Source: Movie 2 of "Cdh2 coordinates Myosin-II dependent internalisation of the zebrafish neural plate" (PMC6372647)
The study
The authors use live imaging, cell tracking and mutants to study how cells behave in the hindbrain region of the zebrafish neural plate during early neurulation, when the plate becomes the neural keel.

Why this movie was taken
It is part of the basic description of wild-type embryos. Nuclei were labelled with H2B-GFP, imaged by confocal microscopy, and tracked in 3D over time with the BioEmergences/Mov-IT software. The movie shows the reconstruction, not raw fluorescence: on a black background, white dots are presumably the detected nuclei and the thin white lines their tracks. Single panel, dorsal view, anterior to top; the white arrowhead at the bottom marks the midline. The movie legend gives about 10-14 hours post fertilisation (hpf), with frames every 2.5 min; the main text gives 9-11 hpf for these movies, so the exact period is unsure. The file has 101 frames, of which only about 33 are distinct. No clock or scale bar is visible in the frames supplied.

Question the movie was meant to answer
How do nuclei move across the neural plate over this period, and do direction and path depend on position or time?

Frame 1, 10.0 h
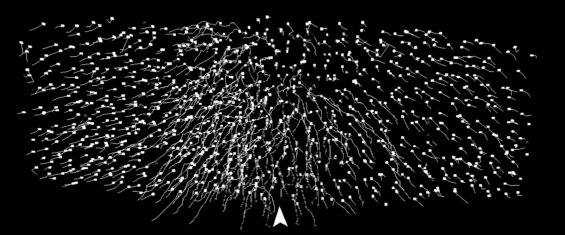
The zebrafish neural plate, in the future hindbrain, is a sheet of neural progenitors lying over mesoderm. In teleosts, its cells converge on the midline and sink inward to build a solid neural keel. In the hindbrain at this stage, the plate has been found to narrow and deepen without lengthening from head to tail (PMC12509490). Other work shows that this needs planar polarity signalling for efficient convergence and N-cadherin (Cdh2) to hold the cells together, and suggests that actomyosin contraction helps medial cells internalise. H2B-GFP marks chromatin, so each dot stands for one nucleus and its track approximates the cell's path. The experiment asks whether that path depends on the cell's starting position or on time. Cell shape is not shown, and a dorsal view hides most of any sinking.

The plate is still broad, with nuclei spread far to both sides of the midline. Lateral nuclei mostly sit at the medial ends of short, nearly parallel tracks; if these are past paths, both flanks are converging, with an anterior component. Closer to the midline, tracks are longer and turn toward the head–tail axis, suggesting convergence gives way to axial movement. Their length could mean faster movement or simply longer tracking, and the denser tracks on one side of the midline may reflect detection or selection rather than biological asymmetry.

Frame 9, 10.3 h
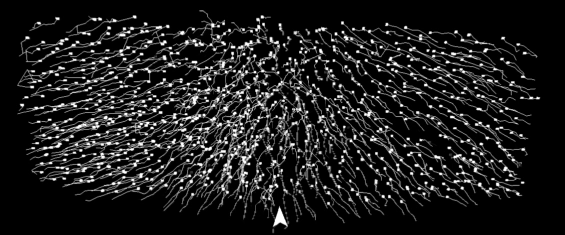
Lateral neural plate cells on both flanks are converging steadily, and convergence is the main movement in this interval. Their tracks have grown to roughly twice their earlier length, with nuclei still at the medial ends, which confirms that the lines are past paths. The cells travel medially and somewhat anteriorly, tilted about 16° on the embryo's left flank and 27° on its right (taking the view as unmirrored). Neighbouring paths stay nearly parallel and seldom cross, as expected if the cells move as a cohesive sheet with little mixing; planar polarity and Cdh2 adhesion probably support this, but neither is seen here. The anterior component is shared by both sides, so it could include drift of the whole embryo.

Nearer the midline, paths steepen toward the head–tail axis, but these cells move only about half as fast as flank cells. Their longer tracks at 10.0 h therefore reflected longer tracking, not faster movement. Anteriorly, medial paths are short and irregular, and cells there may be crowding, or sinking along the hidden depth axis. Medial cells farther back advance slightly faster than those ahead, so the axial movement gathers cells rather than stretching the tissue.

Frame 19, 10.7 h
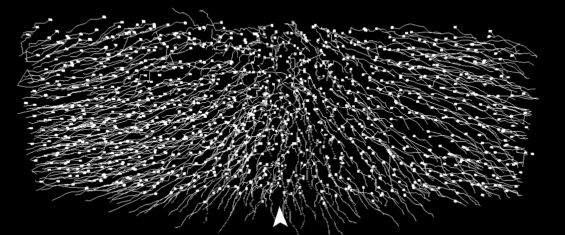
Convergence continues on both flanks, but the two sides no longer behave alike. Right-flank progenitors speed up by about a fifth and turn more directly medial, their anterior tilt halving from about 27° to 13°. Left-flank cells keep almost the same pace and settle near 12°. Direction therefore already changes with time, although it still depends strongly on position, since paths steepen nearer the midline and form a fan. Neighbouring paths stay nearly parallel, as in a cohesive sheet. Easing anterior drift could lower the tilt on both sides, but a speed-up on one side suggests unequal convergence or some sideways drift or roll.

Nuclei still reach the outer edges of the tracked area even though the flanks are moving inward. Cells are probably entering from more lateral tissue, with division or new detection contributing, so the constant width does not argue against convergence. Posterior cells also appear to enter, since medial tracks now start farther back.

Around the midline, anterior cells have lost about half of their headward movement, while posterior cells keep most of theirs. Posterior cells are thus closing on those ahead, and the flanks meet slightly to the right of the arrowhead. Sinking or local rearrangement could absorb these cells, but a dorsal projection cannot separate them from tracking errors.

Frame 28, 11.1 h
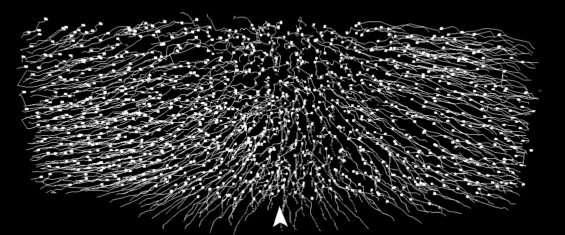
Medial neural progenitors are losing their headward movement, while those on the flanks keep converging only slightly more slowly than before. Near the midline the anterior advance has fallen by about half, both anteriorly and posteriorly, and straight axial paths have partly given way to shorter, winding ones, mainly in the anterior half. Neighbouring nuclei do not scatter more than before, so the winding paths mean that net movement is failing, not that cells have become more agitated. Arriving cells probably have less room to advance within the plane and are crowding, intercalating or sinking toward the future keel. Each path shows only about the last eight updates, roughly an hour on the assigned clock, so a fully tracked path that shortens reports slower movement.

The flanks have not turned further. Cells still travel medially with an anterior tilt of about 14° on the left and 18° on the right, so the right flank's earlier change of heading has paused.

In the anterior part of one flank, nuclei and paths have become denser. Convergence would pack cells this way, and division could add nuclei, but improved detection is equally possible. Neighbouring paths there remain nearly parallel, consistent with continued cohesive movement.

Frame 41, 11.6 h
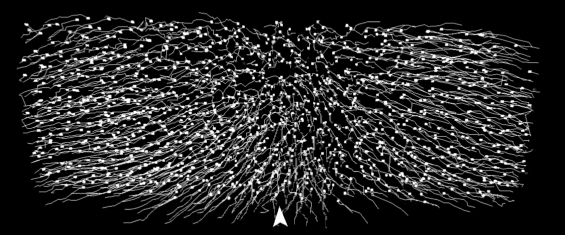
Neural progenitors at the anterior midline have stopped advancing toward the head, while those at the posterior midline still move that way. The two ends of the medial zone are therefore closing on each other, so within this view the tissue shortens along the axis as it narrows, the opposite of convergent extension. Other work on the hindbrain plate found a similar small axial shortening, linked to cells internalising (PMC12509490). Cells arriving from both sides are probably meeting, intercalating and sinking into the forming keel, which would turn much of their movement into hidden depth.

Short, winding paths remain mostly anterior but now reach onto the inner left flank, where some curve around small nucleus-poor gaps. The posterior fan keeps its order. The curved paths do not show true rotation: projected depth movement, division or mislinked nuclei could each produce them.

Flank cells keep converging in nearly parallel streams, but more slowly, by about a tenth on the left and a sixth on the right. Their paths also run more directly medial than at 11.1 h, so both pace and direction depend on time as well as position.

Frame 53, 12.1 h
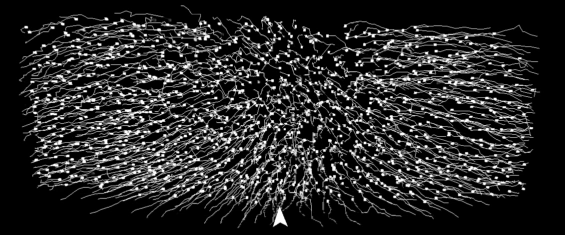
Flank neural progenitors keep converging, but the two sides now differ in pace. Right-flank cells hold their speed and turn almost directly medial, their anterior tilt dropping to about 6°. Left-flank cells keep a tilt near 14° and slow a little further, so the right flank now moves about one and a half times as fast. Sideways drift or roll of the embryo could contribute to this difference. Paths on both flanks stay long and nearly parallel, implying that cells there still move as a cohesive sheet with little neighbour exchange.

Anteriorly, the ordered stream of the right flank now ends abruptly in a cluster of nuclei beside a sparser medial zone, whereas the left flank grades into tangled paths. Cells may be turning into depth at that edge, as expected if the keel is internalising, but lost tracks would look the same. Anterior midline cells now creep slightly backward while posterior ones still advance along fan-shaped paths, with few long, straight ones left at the midline. The medial zone thus continues to shorten along the axis.

The curved paths around nucleus-poor gaps have largely broken up, and gaps have shifted or filled, which argues against lasting rotation and fits transient rearrangement or linking errors.

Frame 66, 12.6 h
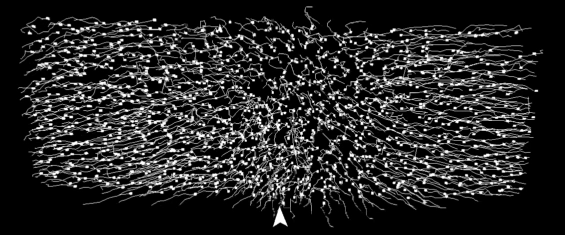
Flank progenitors are still converging, but both flanks slow by about a fifth and now head almost straight toward the midline. The right flank reached this heading gradually, whereas the left lost most of its anterior tilt in this interval, most clearly in its posterior part. Either axial tissue movement or whole-embryo drift could be easing; the tracks cannot separate these. The slowing on both sides together suggests that convergence itself is weakening, since sideways drift would slow one flank and speed up the other.

Near the midline, headward movement is now failing posteriorly too, dropping to about half. The fan has contracted, and nuclei crowd on short, tangled paths almost to the posterior edge, about a fifth denser than at 12.1 h, while the anterior midline remains sparser. Cells arriving from both flanks are probably packing, intercalating and sinking as the keel forms. Axial movement has thus failed first anteriorly and then posteriorly, though sinking remains unseen.

The abrupt anterior edge noted at 12.1 h has dispersed into a gradual transition, so it was probably not a fixed site of internalisation.

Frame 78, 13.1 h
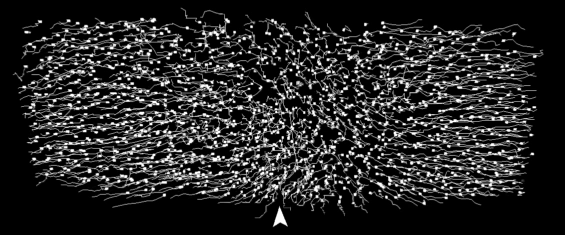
Flank neural progenitors keep converging, with the right flank moving straight toward the midline at an unchanged pace. The left flank slows further and has regained a slight anterior tilt, about 12°, so its straight heading at 12.6 h was brief. The medial zone of short, irregular paths is widening into the inner flanks. On the left, cells nearer the midline followed mostly parallel paths at 12.6 h; their paths have since become shorter, kinked and crossed, while more lateral neighbours remain aligned. On the right, the smooth oblique paths that led into the midline have also broken up and grown sparser.

Incoming cells are probably slowing as they meet tissue already packed at the midline, so the transition moves outward as more arrive. Neighbours scatter no more than before, so lost speed explains the kinked paths better than active mixing. Thickening toward a keel could add to this, because cells at different depths would overlap in dorsal projection. The few angular, stepped paths at the anterior edge look more like tracking errors than cell movement.

Posteriorly, the right arm of the fan has shrunk, but cells left of the meeting zone keep short oblique paths. Anterior midline cells still creep backward while these move forward, so axial shortening continues.

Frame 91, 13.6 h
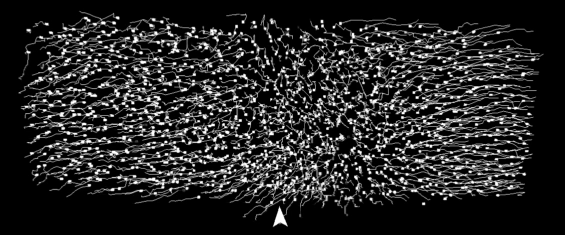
Flank progenitors keep converging, but the two flanks no longer share one heading. On the right flank, where paths are longer and smoother, cells now bend slightly posteriorly as they move medially, by about 9° anteriorly and less farther back; only cells near the posterior midline still angle anteriorly. On the left flank, many outer anterior paths still tilt anteriorly. Opposite tilts could reflect local differences in convergence, or a slight rotation of the whole embryo; drift along the axis alone would tilt both sides the same way.

The right flank keeps its pace while the left slows again, so right-flank cells now move about twice as fast. Sideways drift could add to such a difference, but it would also carry the meeting zone leftward, and posteriorly that zone lies to the right of the arrowhead.

Nuclei nearest the midline remain packed on short, winding paths, consistent with crowding, intercalation or hidden sinking into the keel. The widened zone of such paths persists on both inner flanks without clearly growing or retreating. Oblique paths also persist posteriorly on the left, so ordered arrival and medial stalling still coexist.

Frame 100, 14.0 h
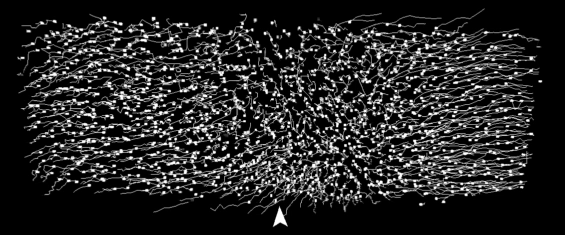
Flank progenitors are still converging, but the right flank has now slowed too, and the two sides approach each other at a little over half their speed at the start. The opposite tilts persist: right-flank cells, including posterior ones, drift about 8° posteriorly as they move medially, while left-flank cells tilt about 7° anteriorly. Anterior cells on both flanks are also carried slightly rightward relative to posterior ones. Both features fit a slight rotation of the whole embryo added to nearly straight convergence; locally different tissue flows remain possible.

Nuclei near the midline follow short, winding, often oblique paths and move more slowly within the plane than in any earlier interval, while neighbours scatter no more than before. The anterior midline remains sparser than the posterior. Cells may be intercalating or sinking into the keel there, but neither can be confirmed in this view. Posteriorly only short oblique paths remain of the fan, mainly left of the meeting zone, and headward movement there is weak.

Overall, position determines whether cells stream or stall, while time lowers their speed, alters their heading and moves that transition outward.

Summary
The hindbrain neural plate is a sheet of progenitors that converges on the midline and, as other work shows, internalises to form the neural keel. At 10.0–10.3 h the plate was broad: flank nuclei moved medially and anteriorly in parallel, about twice as fast as medial nuclei, whose paths ran more along the head–tail axis. By 10.7 h the right flank had sped up and turned more directly medial. From about 11.1 h, anterior medial cells followed short, winding paths; by 11.6 h they had stopped advancing, while posterior medial cells kept moving headward until this halved by 12.6 h. Nuclei did not scatter more among neighbours, so these cells stalled within the plane rather than becoming more erratic. The flanks kept converging throughout but slowed, the left more than the right, and their closing speed ended at a little over half its initial value. By 13.6–14.0 h they tilted in opposite directions. Cells arriving at the midline were probably crowding, intercalating and sinking, though this projection shows none of these directly. Times are assigned and only 33 updates are distinct, so rates are relative and times may not match true developmental age.

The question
The movie partly answers it: direction and path depend on both position and time. Flank nuclei take long, nearly parallel paths toward the midline, whereas medial paths steepen toward the head–tail axis and then shorten. The anterior tilt of the right flank falls from about 27° at 10.0–10.3 h to 13° by 10.7 h and near zero by 12.6 h; the left changes less, from about 16° to 4° at 12.6 h, and partly recovers. Speed also falls with time on both flanks. The cause is less clear. Movement in depth is hidden, whole-embryo drift or rotation could alter headings, and mislinked tracks affect path shape. Each path covers only about the last eight updates. One embryo cannot show how reproducible the pattern is.

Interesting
1. The medial zone shortens along the axis while it narrows. Anterior midline cells stop and then creep backward from about 11.6 h, while posterior ones still move headward. Despite this inflow, nuclei do not accumulate at the anterior midline, so cells are probably leaving the plane. This fits earlier reports of convergence without axial lengthening (PMC12509490). I am fairly sure of the pattern and unsure how much projection contributes. Depth velocity in the 3D tracks, with membrane labelling, would separate sinking from lost detection; *cdh2* mutants, whose plate cells fail to internalise, would test the link.

2. Headward movement fails first anteriorly and later posteriorly (10.7–12.6 h), and the flanks lose most of their anterior component over a similar period. This could be a wave of keel formation, or easing drift shared by the whole field, although drift alone would not stop anterior cells before posterior ones. Tracking notochord or mesoderm nuclei as a reference would test this.

3. The two sides are unequal: the left flank slows by about 60% and the right by about a third. From about 10.7 h the meeting zone often lies to the right of the fixed midline arrowhead, most consistently posteriorly. Sideways drift could explain the speeds but would move that zone leftward. Late opposite tilts fit a slight rotation of the embryo. I am fairly sure of the asymmetry and unsure of its meaning. Registering several embryos to a labelled notochord would show whether it persists.

